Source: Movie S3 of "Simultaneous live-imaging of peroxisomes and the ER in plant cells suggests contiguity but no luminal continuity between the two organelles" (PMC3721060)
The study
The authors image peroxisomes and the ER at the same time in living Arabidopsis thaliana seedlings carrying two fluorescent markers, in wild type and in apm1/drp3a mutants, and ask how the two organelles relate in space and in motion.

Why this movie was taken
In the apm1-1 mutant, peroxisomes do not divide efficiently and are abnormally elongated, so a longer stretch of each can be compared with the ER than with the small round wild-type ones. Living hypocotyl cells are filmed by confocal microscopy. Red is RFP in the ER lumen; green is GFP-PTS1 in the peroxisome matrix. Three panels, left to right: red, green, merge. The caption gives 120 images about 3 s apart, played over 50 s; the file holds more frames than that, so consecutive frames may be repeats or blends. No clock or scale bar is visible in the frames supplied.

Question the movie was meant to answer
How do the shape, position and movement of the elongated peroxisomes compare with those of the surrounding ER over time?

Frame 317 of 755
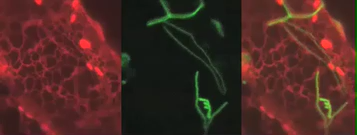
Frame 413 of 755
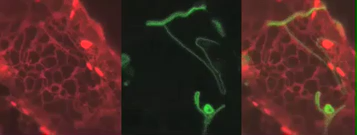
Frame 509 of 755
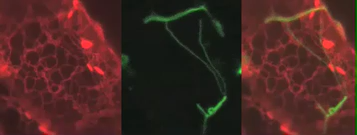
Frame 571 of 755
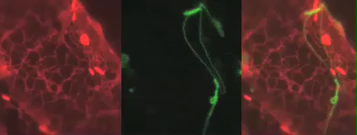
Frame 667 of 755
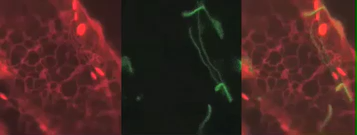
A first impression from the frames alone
A mobile ring survives tension, then opens just where the two pieces part: interlocked hooks or a knot may precede the apparent division. Seen: the zigzag packs into a ring with a dark centre (388-474). The ring shrinks but persists while the tubule on both sides becomes fairly straight (561-625), and it moves with the tubule, so it is not simply wrapped around a fixed post. When it opens, one piece shows a curled end beside the other piece's tip, and a gap follows (647-667). From about 496 the segment beyond the ring is brighter than the one behind it. Inference: a plain slack loop should pull straight, so the ring may be a real knot, two hooked organelles, or a loop held by membrane contacts. The brightness step may mean separate matrices before separation. It may also be doubled tubule, because the brighter piece dims as it straightens (711-755).

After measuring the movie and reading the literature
Peroxisome "break" may be two tubules parting
In a plant mutant with very long peroxisomes, one tubule seems to break at a small ring, but the two pieces were probably already separate peroxisomes, one with a coiled end lying against or around the other's tip, although a single-colour movie cannot prove it.

What decides this case cannot be measured here: one matrix colour in one plane cannot tell two touching peroxisomes from one folded peroxisome. I also looked for a gap at the joint before it opened and found none in 17 of 17 frames, although the same measure drops to 0.3 after parting. The conclusion below is an inference about one event.

Plant cells with defective DRP3A make very long peroxisomes. Late in Movie S3 one tubule appears to divide at a small ring. The ring and the parting are real. A dark-centred ring is measurable at 389-473 and in most frames from 523 to 635, and is gone by 641. It travels about 3.3 um, then parks. It opens within one image update, without video blending. The hole is lost around 511, so one persistent ring is not shown; tension was never measured.

The two pieces were probably already separate. Early on, a thickness step slides about 5 um down the left arm, with 1.4-1.9 times more signal below it, while the arm's tip mostly stays put. That is what one tubule gliding along another would produce. By frames 217-341 a bright tubule lies inside a dimmer V, and the brightness difference exists by 255-301, not first at 496. No thinning neck appears. Against this, brightness varies widely within each piece, step and tip positions are partly correlated, and the sharper Fig 5A shows the arms apparently joined at the foot. I put separate organelles at about 70%, and true hooking at about 25%.

Two other movies give context, one event each. In Movie S5 a multi-loop tangle pays out into a straight tubule without parting, so such rings can be simple slack. In Movie S6, the paper's example of breakage, the joint is bright and its ends are offset. Its link dips twice, to 0.42 and 0.30, and recovers before the final parting; none of 39 length-matched control stretches falls so low. Most earlier readings at that joint look continuous, so an early break with re-contact, or a focus change, remains possible.

The source paper already shows in two colours that such tubules overlap, glide and separate without mixing (Fig 3D). It prints Movie S3 only to about frame 300, and I found no mention of the ring. What remains new is modest: a coiled ring at one parting point, and a caution that single-colour labelling can make separation look like division. Photoconverting one side before parting would settle it.

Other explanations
(a) Scission of one folded or branched peroxisome at the ring, about 30%. For: arms look joined at the foot in Fig 5A; no gap before opening; the paper reports occasional fission in the mutant. Against: sliding overlap, early brightness step, no neck. A very fast or sub-resolution neck is not excluded.
(b) Interlocked hooks, about 25% overall, a subset of the 70%. For: both ends hooked or compact at 641-645, opening in one update, a little signal reassigned to the dim piece. Against: side-by-side contact gives the same picture; topology unresolved.
(c) A true knot in one tubule, under 5%. In S5 (1 case) a multi-loop tangle pays out into a straight tubule without parting.
(d) Loop round an ER strand as the holding force, about 15% as a contribution. The ring moves 3.3 um, then parks at 593-635; an ER strand crosses just above it, none is resolved in the hole.
(e) Recoil after a break, as described in plant mitochondria: cannot explain a ring present before the gap.
(f) Video artefact: excluded for the opening.

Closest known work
Nearest: PMC3721060 (source, opened): two-colour evidence that intermingled peroxisome tubules glide apart without mixing (Fig 3D). Left as new: a coiled ring at the parting point in Movie S3, and early dips at the joint in Movie S6, which the paper calls a break. PMC4585081 (opened by passages): plant mitochondria make loops, rings and coils with ER, and curl after fission; different organelle, and the curl follows the break. PMC4740372, PMC7344225, PMC5294785 (listings only, not opened): peroxule elongation and DRP3 fission; peroxisome-ER tethers; no rings in the openings shown. Searches on knots, entanglement and interlocked rings found nothing on peroxisomes; the search covers titles and abstracts only.

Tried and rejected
Brightness as proof of separate matrices: rejected, both pieces vary too much (dim 127-379; bright 157 at 721). A gap at the joint before 641: looked for, not found in 17 of 17 frames, while the same measure falls to 0.3 after parting. Signal bookkeeping as proof of threading: only suggestive. One continuous ring from 388 to 639: not shown. Brightness step starting at 496: wrong, present by 255-301. Knot: weakened by S5. Frame-blend ghost: rejected. My first S6 control used shorter stretches than the joint; repeated with matched length, the dips stand. S6 as proof of two organelles: not claimed, since early scission with re-contact or a tubule leaving the focal plane would also dip.

